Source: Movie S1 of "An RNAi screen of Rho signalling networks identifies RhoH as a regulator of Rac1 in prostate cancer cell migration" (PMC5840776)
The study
The authors use siRNA to lower the expression of Rho GTPases and their partners in PC3 cells, a human prostate cancer line that migrates mainly as single cells, and test what this does to migration and cell shape. One of the genes they follow in detail is RhoH.

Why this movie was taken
It is the control of a set of three; the other two show cells given siRNAs against RhoH. Here the cells received control siRNA and were seeded sparsely in a plastic multi-well plate. The images are transmitted light, apparently phase contrast, with no fluorescent marker; the methods give a 10x objective, 37 °C and medium with 1% serum, with imaging from about 48 h after transfection. Single panel. One frame every 8 min; 136 frames would be about 18 h, although the methods say 24 h, and no clock is printed. Scale bar 20 µm.

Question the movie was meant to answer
How do single control PC3 cells move and change shape over time when no direction is imposed on them?

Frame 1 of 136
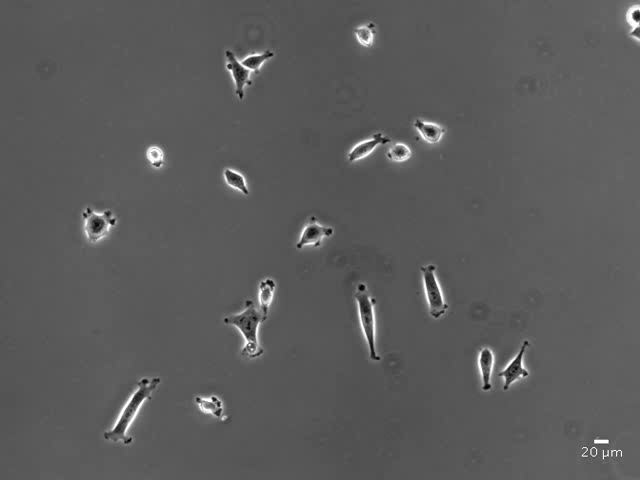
These PC3 prostate cancer cells have attached to the plastic of the well and adopted varied shapes, mostly as separate cells with a few touching pairs, so each is largely free to set its own direction. In migrating cells generally, Rac and Cdc42 drive the actin polymerisation that pushes out protrusions, integrin adhesions anchor them to the substrate, and RhoA-driven actomyosin contraction pulls in the body and rear. A cell advances when one protrusion wins and the others retract. RhoH is an atypical, GTPase-deficient member of this family (PMC8072805); these cells received control siRNA, so they set the baseline for shape and movement against which its loss will be judged.

At this moment the cells span several states of spreading and polarity. Some are spindles, the longest roughly 110 µm, with small phase-dense protrusions at both ends, which suggests two competing fronts. Others are multipolar, with three or more such tips separated by smooth, inward-curving edges, as expected where cortical tension pulls between adhesion sites. A few are compact and phase-bright, meaning thicker and less spread; whether they are spreading late, retracting, preparing to divide or dying cannot be told yet. The dark tips are probably small ruffling lamellipodia, but one frame cannot show which are advancing.

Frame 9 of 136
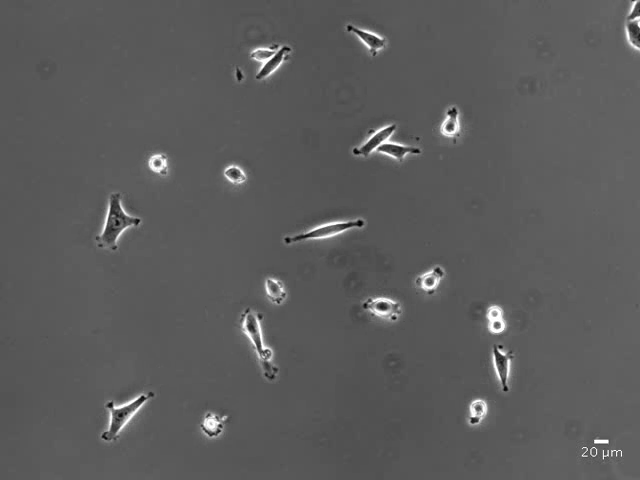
The cells keep choosing an axis and abandoning it, so over about an hour they change shape far more than they change position. The central multipolar cell extends three protrusions, loses one, and stretches into a spindle over 100 µm long, with its two remaining tips pulling apart. The long spindle nearby does the reverse: after growing a side protrusion it collapses within about 16 min into a compact, phase-bright body, then puts out tips along a nearly perpendicular axis. Such abrupt shortening probably reflects adhesion release under RhoA-driven contraction, with Rac-driven protrusion then restarting elsewhere.

Compactness is therefore, for several cells, a reversible phase: the round member of the upper-right pair has spread into a spindle. In the upper-left pair, a cell retracts and leaves a small fragment behind, suggesting an adhesion that outlasted the tail.

The bright doublet at right travelled about 170 µm in one frame, too fast for crawling, so it is probably floating.

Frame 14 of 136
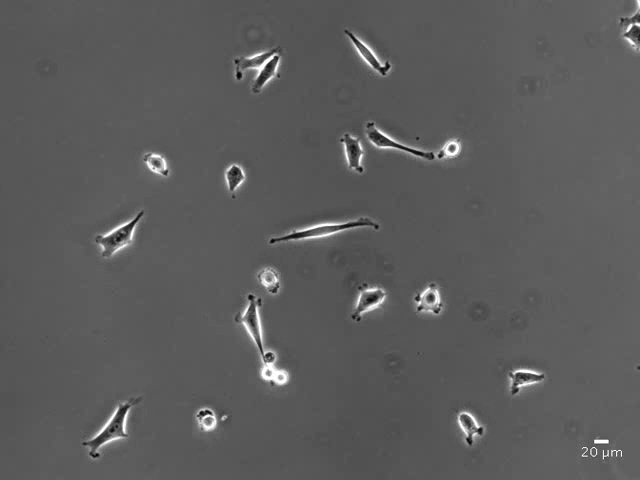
Meeting a neighbour now looks like one trigger for collapse, and cells often part afterwards. Below and right of centre, two compact cells spread until their tips came close. One then rounded up within a single 8 min interval, and the other shortened in the next, widening the gap. In the upper-right pair, one cell rounded while touching its partner, moved clear and respread along a steeper axis.

This resembles contact inhibition of locomotion. In other work on PC3 cells, EphA receptor contact drives such repulsion through Vav2 and RhoA (PMC4058079), probably the route here. Isolated cells also shorten, however, so some pairings may be coincidence. The central spindle, with no neighbour at its tips, stretched to about 155 µm.

In the upper-left pair, the fragment stayed in place as a separate piece for about 40 min with no visible link, so it had been shed; a cell of the pair, after rounding and respreading, has now extended a new protrusion to it. The drifting doublet has lodged against a spindle's tail, consistent with floating.

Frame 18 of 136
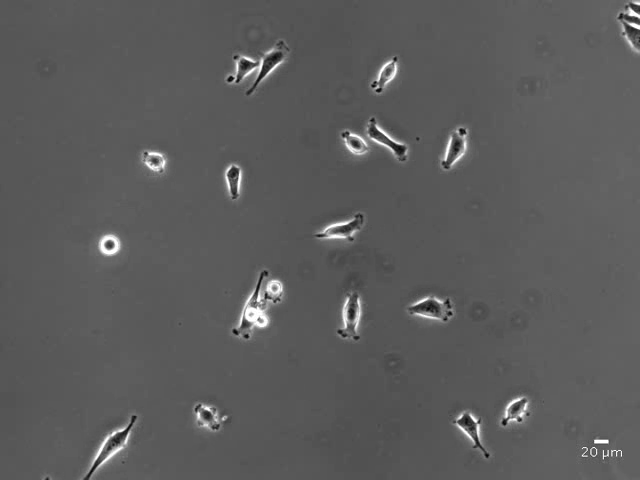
The central spindle has ended the tug-of-war between its two fronts. As it drew in from both ends, it grew a side protrusion near its right end, while its left tip lost its ruffle and thinned to a tail. The tail then released, shortening the cell by about 40 µm in one 8 min interval and leaving a thin line behind, probably a retraction fibre. Contraction probably outlasted the tail's adhesions.

At left, a spread cell became a smooth, bright sphere within about 16 min and has stayed so. Other compact cells keep ruffling tips, so this is probably mitotic rounding, though detachment is not excluded.

Contact again preceded collapse: the small cell below centre spread, touched a neighbour's new protrusion, then rounded. But the isolated top spindle also collapsed and respread, so contact is not required.

The floating doublet is now bound to its host: the retracting tail drew it about 70 µm to the cell body.

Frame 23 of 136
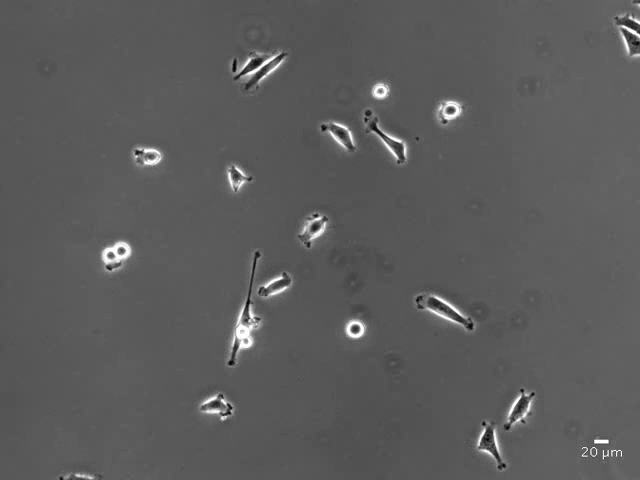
The smooth sphere at left was in mitosis. It has split into two round daughters, and the lower one is already putting out a dark, ruffling edge, so re-adhesion began within about 24 min of division. Two more spindles, one at the top and one below centre, have each become a smooth sphere within one 8 min interval and stayed round, so they have probably entered mitosis too. In dividing cells generally, Cdk1 loosens adhesions and the RhoA activator Ect2 stiffens the cortex.

Migratory collapse looks different, because tips keep ruffling and respreading follows quickly. The polarised cell at right rounded in one interval, then stretched along a new axis into a spindle about 90 µm long within about 30 min.

My call that the central cell had settled its tug-of-war was premature: its left tail regrew a front, and the cell collapsed toward it, reversing direction. The lower-right pair touched and then parted without rounding, so repulsion can be milder than full collapse.

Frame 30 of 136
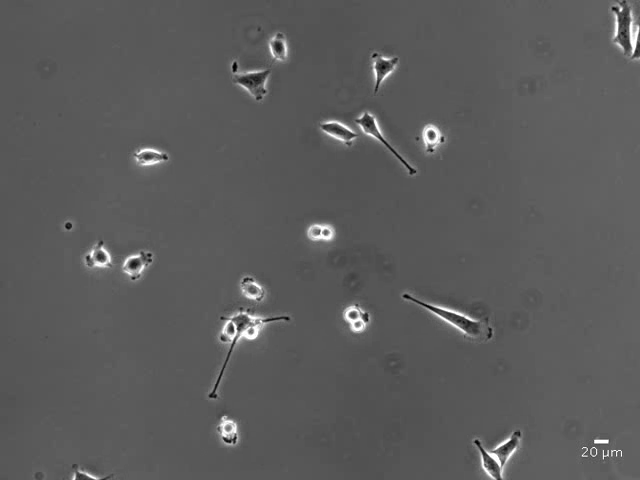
Mitosis was the right reading for the sphere below centre, which split within about 16 min, but wrong for the top one, which respread as a single cell. It had been a smooth sphere for about 32 min, as long as the sphere that divided, so even sustained rounding is not diagnostic. In HeLa cells, partial loss of adhesion alone triggers contractile rounding without Ect2 (PMC10165398), which may apply here. The central cell that had reversed direction gives a full sequence: it retracted, held a smooth sphere, then divided about 40 min after rounding. The left daughters spread, elongated side by side and are now about 50 µm apart, so each quickly recovers independent motility. Another small cell rounded and drifted away within about 40 min, so it probably detached.

Contact has mixed outcomes. A neighbour touched the upper arm of the cell carrying the floaters, and within 8 min the arm collapsed and the neighbour contracted, consistent with repulsion; its opposite tip kept advancing. Yet the upper-middle pair has stayed in close contact without rounding.

One of the captured floaters now appears to be spreading, so it was probably viable. The large right spindle has held one axis, with a broad front and thin rear.

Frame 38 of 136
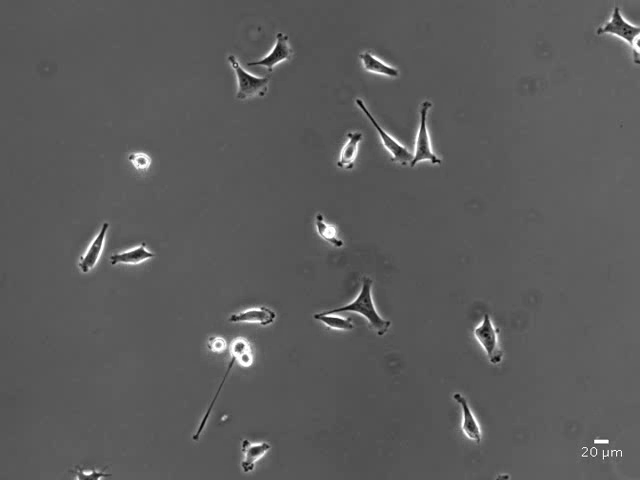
Mitosis resets adhesion and polarity, but sister cells restart at different speeds. Below centre, both daughters re-adhere and spread as near mirror images within about 25 min of frame 30, probably by reassembling adhesions and Rac-driven protrusions together; the smaller then contracts and respreads. In mid-field, only one daughter spreads, while the other stays round and rides on or against it, still poorly attached.

The large right spindle shows that even a persistent axis is temporary. Its tail releases, shortening the cell by roughly 70 µm in one 8 min interval, and it then turns downward with no neighbour nearby. The upper-middle pair has parted, its smaller cell rounding as the gap opened, and the larger spindle reverses: its former front becomes a thin tail as its body advances along its old tail, until it meets another neighbour without collapsing so far.

After a neighbour climbs against it, the cell carrying the floaters rounds up, yet it keeps a thin arm about 125 µm long, so retraction is local to each adhesion. One captured floater's spreading was transient: it rounded and separated, and only now shows small protrusions again.

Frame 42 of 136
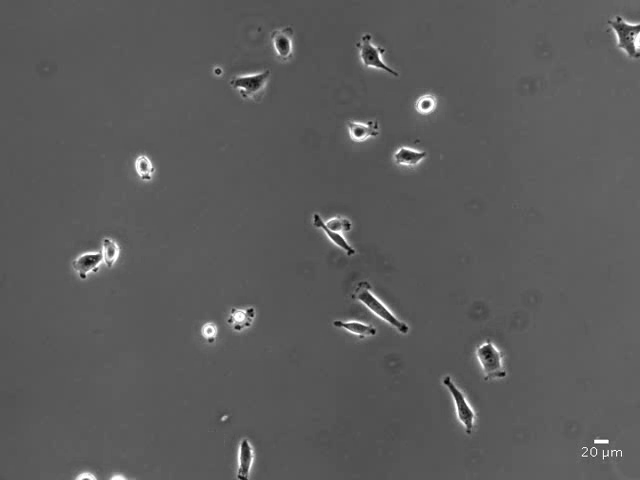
Losing its last adhesion lifts a cell off the substrate altogether: the rounded host of the floaters, below centre, lost its final anchor. Its arm shortened by roughly 100 µm within 8 min, drawing the body along it, then disappeared by the next frame. The still-paired spheres then moved about 90 µm in 8 min, too fast for crawling, so they had detached; by the following frame they were gone from there. Contraction probably outpulled the final adhesions; why they failed to renew is unclear.

The delayed mid-field daughter slid off its sister and spread beside it, so its weak adhesion was temporary. The cell above the lost pair rounded instead but kept small ruffles all around its edge, suggesting that protrusive activity persisted without a dominant front. At the top, a cell drew back and left a small fragment behind, probably the piece shed earlier, which rounded up in place.

The upper-middle contact did end in retraction, contrary to my earlier impression: the spindle lost its tail and pulled clear. Its partner stretched to about 100 µm, then rounded within 8 min and is now a smooth sphere, possibly entering mitosis. The triangular cell lost its long left arm in one interval and became a spindle, again showing how losing one protrusion can re-set polarity.

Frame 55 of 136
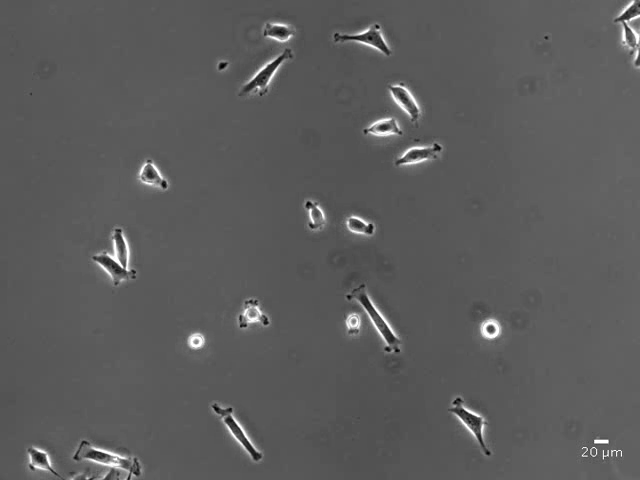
Contact repeatedly ends in contraction and separation, yet these cells soon rebuild an axis. In the upper-middle group, one cell's tail touched a neighbour; by 24 min later it was a smooth sphere clear of it, and within another 16 min it was spreading again. The smaller neighbour of the large central spindle rounded, the spindle collapsed against it in the next interval, and the two parted; the large cell then restretched to over 100 µm along nearly its old axis. RhoA-driven repulsion would fit both. The left pair behaved differently: one cell shortened and a narrow gap opened for about 16 min, but their tips met again and they have ended touching, so contact alone does not decide the outcome.

My suggestion that the upper-middle sphere was entering mitosis was wrong: it respread undivided. A lower-right spindle has now rounded within 16 min with no neighbour nearby, so mitosis is possible but unproven.

The many-ruffled cell polarised into a spindle, then returned to several competing fronts, so a dominant front can be lost again. The small fragment near the top also spread and changed shape, so it probably retains working actin and adhesions.

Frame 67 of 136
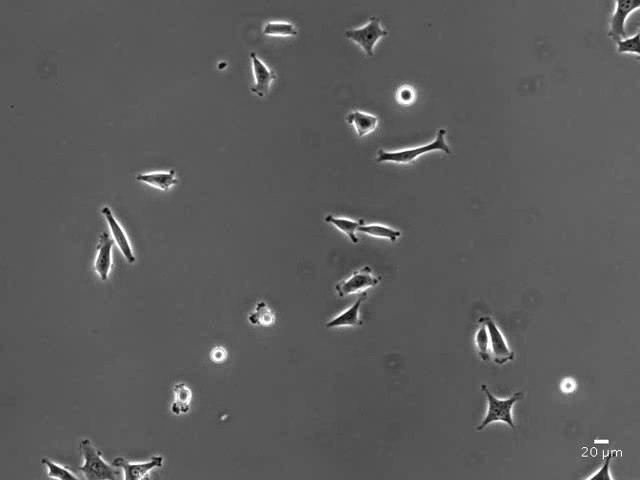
The sphere at right was a mitotic cell: it had split by 48 min after frame 55, nearly an hour after it rounded, and within another 48 min both daughters had spread and elongated side by side. The mitosis I left unproven is therefore confirmed. An upper-middle spindle has since become a smooth sphere and stayed round for at least 16 min, so it may be next.

Contact repulsion here resets cells without necessarily dispersing them. In the mid-field pair, the tips met, the right cell shortened and a gap opened, then both reached out and met again, twice over; they now lie touching. RhoA-driven retraction followed by renewed protrusion would explain this.

Isolated cells also cycle. The lower spindle collapsed toward its upper, ruffling end within 16 min, so contraction also carried its body forward, then alternated between compact and elongated. The many-ruffled cell likewise stretched twice and collapsed twice, so contraction probably recurs before any front can stabilise. The neighbouring round cell briefly put out a ruffle but failed to spread, suggesting weak adhesion.

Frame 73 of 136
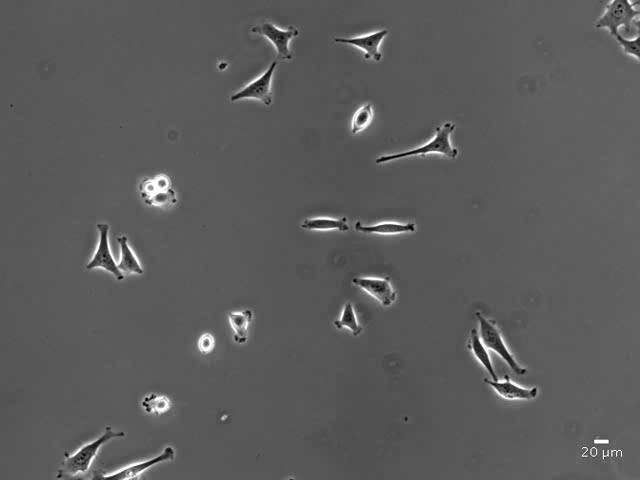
The smooth sphere that I thought might be entering mitosis probably detached and divided afloat. It shifts beside the large upper spindle, is gone from there by the next frame, and a bright doublet appears roughly 190 µm away, though identity across that jump is unproven. A second sphere drifts the same way at a similar speed, indicating fluid flow rather than crawling. The doublet lodges on the left cell, which had already rounded with small ruffles and now spreads again beneath it, so the rounding was not caused by the landing.

Below centre, the smaller of two touching cells rounds within 8 min, its larger neighbour shortens in the next interval, and both then respread apart, consistent with contact repulsion. The mid-field pair repeats its cycle: the left cell contracts, opens a gap, then re-extends. In the left pair, however, one spindle collapses and respreads without leaving its partner, so contraction and separation can be uncoupled.

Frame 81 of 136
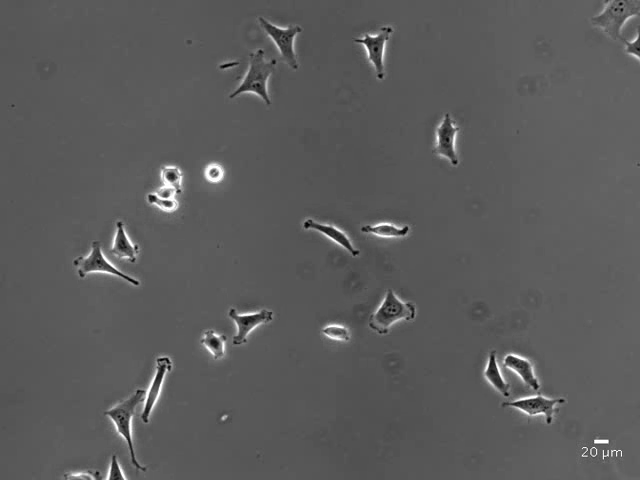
Losing adhesion, rather than failing to protrude, takes one cell out of migration. The upper-middle cell had spread into a triangle with three tips, then drew them in within about 16 min, became a smooth sphere and drifted left, finally about 160 µm in 8 min, so it had detached. A dark band across it may be a metaphase plate, so mitosis may have loosened its adhesions. Such loss need not be final: the captured doublet's cells now grow small ruffles and angular edges as they re-adhere. The persistently round cell below them also spreads without dividing, so its poor attachment was temporary.

The mid-field pair complicates simple repulsion. Both cells first shortened largely from their free ends, bunching together at the contact, and separated only later. Probably contraction released the outer adhesions first. The left pair, which had stayed close, has also parted after one member rounded.

The large upper spindle lost its tail within 16 min and rebuilt a steeper axis. By contrast, the ruffled lower-left cell polarised into a spindle about 90 µm long and has held that axis for roughly 30 min.

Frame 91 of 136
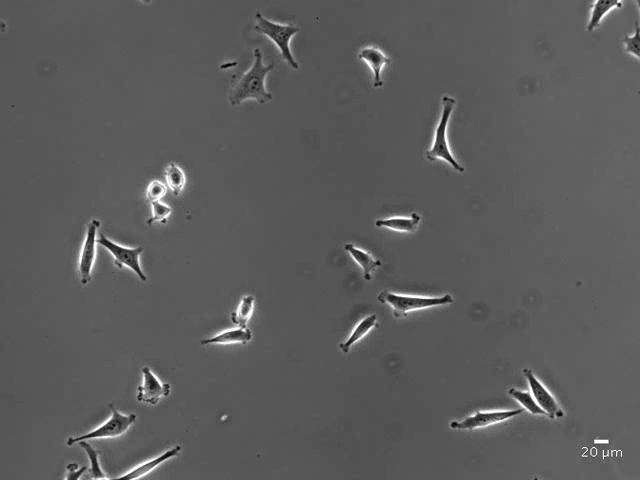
Contraction keeps breaking up established axes, but adhesion strength probably decides what follows. The lower-left ruffled spindle, lying against a larger neighbour, gave up the axis it had held: within about 24 min it shortened into a round cell ringed with ruffles, then respread with several fronts. Retained protrusions make this look like lost polarity rather than mitosis. Contact repulsion would fit.

The mid-field pair stretched alongside each other to about 100 µm, then shortened one after the other and parted. The left cell drew in its tail while its front held, so here contraction also moved the body forward. The small cell below reached a larger neighbour and retracted within 8 min; both later elongated apart. By contrast, the left pair rejoined and stayed in contact, and below it a cell rounded on meeting its neighbour, then respread still touching.

I called the captured cells' weak attachment temporary too early: all three spread, rounded again and only partly respread. The drifting sphere is gone, so its division remains unproven.

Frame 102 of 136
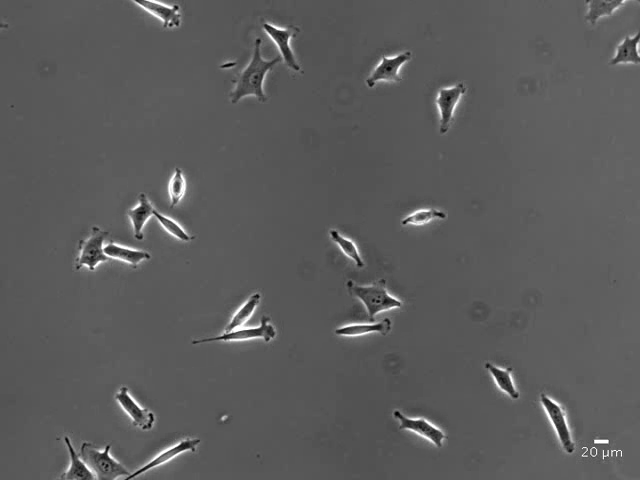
Contact is dispersing some groups and leaving others together. At lower right, the three touching cells separate in three directions, the left one crawling about 95 µm away and the smallest rounding before it respreads clear. The ruffled lower-left cell meets its neighbour, rounds within about 16 min with ruffles retained, then repolarises apart. Both fit contact repulsion through RhoA.

The spindle left of centre instead keeps fronts at both ends, then thins its far end into a tail and broadens its front on the side where its neighbour touches it. Contact here did not reverse the cell, though whether it guided the choice is unclear. The left pair also stays close, even as one cell loses its long arm within 8 min.

The isolated upper-right spindle shortens, rounds and respreads within about an hour, so contraction needs no neighbour. No rounded cell visibly divided.

Two of the captured cells have now elongated or spread well, so their attachment has improved after their earlier relapse; the third stays bright.

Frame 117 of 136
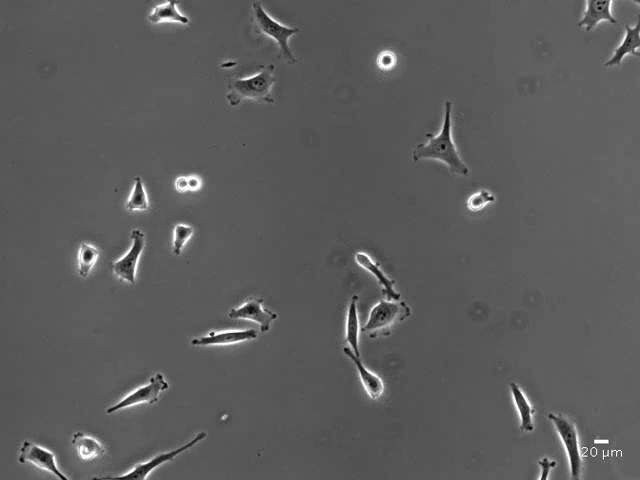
Contact is reshaping this population in two directions, probably through contraction followed by new protrusion. The left group has broken up: one member rounded before partly respreading, and all four now stand apart. In mid-field the opposite happens. A cell about 100 µm away crawls up and touches a spindle that had itself rounded and respread, making a loose four-cell chain.

My note that contact did not reverse the cell left of centre now looks premature. By 24 min before its rounding neighbour came free, it seems to have contracted about 50 µm along its old tail, though the overlap makes identities less certain. The partner then rounded with ruffles, and the two respread apart.

Isolated cells still contract unaided: the upper-right one rounded, then spread large and triangular over about 80 min.

The bright cell above the left group became a sphere by frame 109 and has now divided, about an hour later. The newly rounded upper sphere may be mitotic, but this is unproven.

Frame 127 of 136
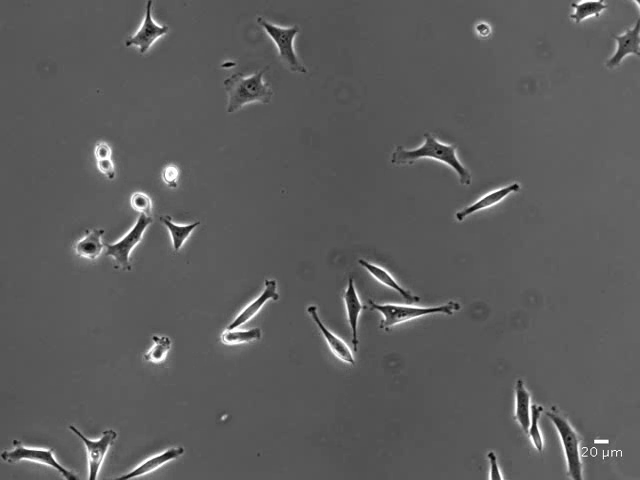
Division and contact keep breaking axes, and protrusion rebuilds them. The upper sphere was probably mitotic: by 24 min a bright doublet appears closer to the left group, drifts on and lodges above it, where the lower daughter now extends a small tip. The sphere probably divided weakly attached, though identity across the drift is inferred. The attached doublet below has ruffled, but only one bright body stays distinct, so one daughter may ride on the other.

Left of centre, one cell rounded at a spindle's tip; the spindle held its length, still touching it, for one more interval, then collapsed and opened a gap. Both respread and touched again within about 40 min of the rounding, consistent with temporary RhoA-driven repulsion. The left group's separation was also temporary: its largest cell reached both neighbours, and the upper one rounded while still touching it.

In mid-field, the broad cell built a front away from its neighbours, becoming a spindle about 125 µm long. The isolated triangular cell lost its long arm within 8 min and kept an opposite front.

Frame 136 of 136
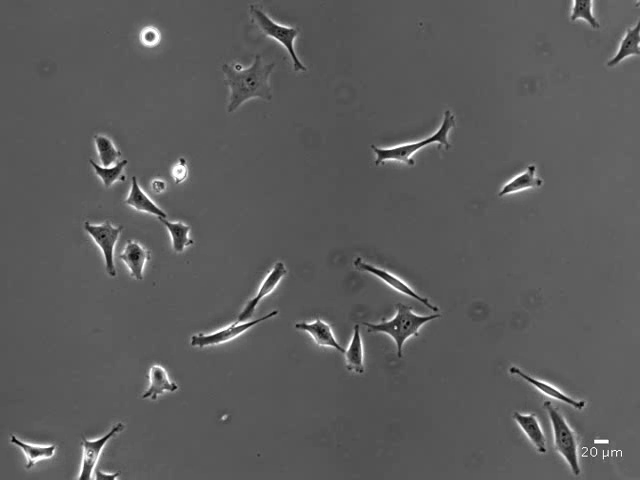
The control cells end as they began, with contraction repeatedly breaking an axis and new protrusions rebuilding it. The lodged doublet has become two spread daughters, showing that these two can re-adhere; their drift origin remains inferred. The other bright doublet briefly showed two bodies again, supporting my idea that one daughter rides on the other.

In the left group, the round cell spread within 16 min, touched another neighbour and stayed tip-to-tip, even as that neighbour shortened and respread. The large spindle beside it let go and became compact with ruffles. In mid-field, two cells collapsed in turn, then respread still touching. Left of centre, a short cell instead stretched to about 130 µm, its front leading away from its partner. Contact is therefore an unreliable predictor of repulsion, which probably depends on local adhesion and RhoA activity.

The isolated right spindle lost its tail within 16 min without contact. The isolated upper-left cell has been a smooth sphere for at least 24 min, probably mitotic, but the movie ends before it divides.

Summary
Control PC3 cells cycle between adhesion-anchored protrusion and contraction, so polarity is temporary. Rac-driven protrusion and RhoA-driven contraction probably alternate, though neither was measured. Within the first 2 h, multipolar cells became spindles, and spindles collapsed and chose new axes, often within 8 to 16 min. The central spindle reached about 155 µm by 1.7 h, lost its tail, regrew that front, reversed by 3 h and then divided by 4 h. A large spindle on the right held one axis for longer, but turned by about 5 h.

Mitosis also erased polarity. The left cell divided by 3 h and the right sphere at about 8 h, and their daughters soon spread and elongated. Loss of attachment carried some cells away, including the paired spheres just after 5 h. Contact often led to contraction and separation (7 to 12 h), yet the left group broke up at about 15 h and had partly rejoined by 17 h. At 18 h there were more cells, some touching, and axes were still being broken and rebuilt.

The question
Single control cells move by intermittent crawling with frequent repolarisation. They grow one or more ruffling tips, elongate along the winning axis, release the tail or collapse entirely, and respread along the same or a new axis. Many change shape far more than position: over 56 min, cells that could be followed moved a median of about 13 µm net, while their length swung by about 27 µm.

The movie answers this partly. Frames 1 to 9 show axis switching, 14 to 23 elongation, tail release and reversal, 23 to 38 relative persistence followed by turning, and 102 to 136 contraction in isolated cells. Speed, directionality and shape distributions need tracking across fields, excluding contact, mitosis and drift. This movie alone cannot show what RhoH contributes: net movement is lower in the two companion siRhoH fields (about 7 to 9 µm over 56 min), but they began with about half as many cells, and one field each proves nothing. Sampling every 8 min often hides whether adhesion failure or contraction comes first.

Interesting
1. Isolated cells repeatedly collapse and respread (frames 14 to 18, 20 to 25, 55 to 67, 102, 136), one after about half an hour as a smooth sphere. This could reflect excitable bursts of RhoA activity, or partial adhesion loss, which in HeLa cells itself triggers contractile rounding (PMC10165398). I am confident of the cycling but unsure of its cause. A RhoA biosensor with an adhesion marker, imaged every 10 to 30 s with and without ROCK inhibition, would test it.

2. Contact has mixed outcomes: one cell often rounds and its neighbour shortens within about 16 min (frames 14, 73, 120), yet other pairs stay together or soon rejoin (42 to 67, 136). Local adhesion or Eph-ephrin balance might decide; in other PC3 work, EphA signals repulsion through Vav2 and RhoA (PMC4058079). I am confident of the variation, less so that contact causes the collapses. Collapse rates at contacts could be compared with matched isolated cells, with and without EphA or EphB signalling blocked.

3. Some rounded cells apparently detach, drift, divide and reattach (frames 67 to 91, 117 to 136), a possible route to dispersal. Spreading of lodged daughters is clear, but their origin is inferred. Nuclear labelling, faster imaging and controlled flow would test this, and stronger matrix coating should reduce it.

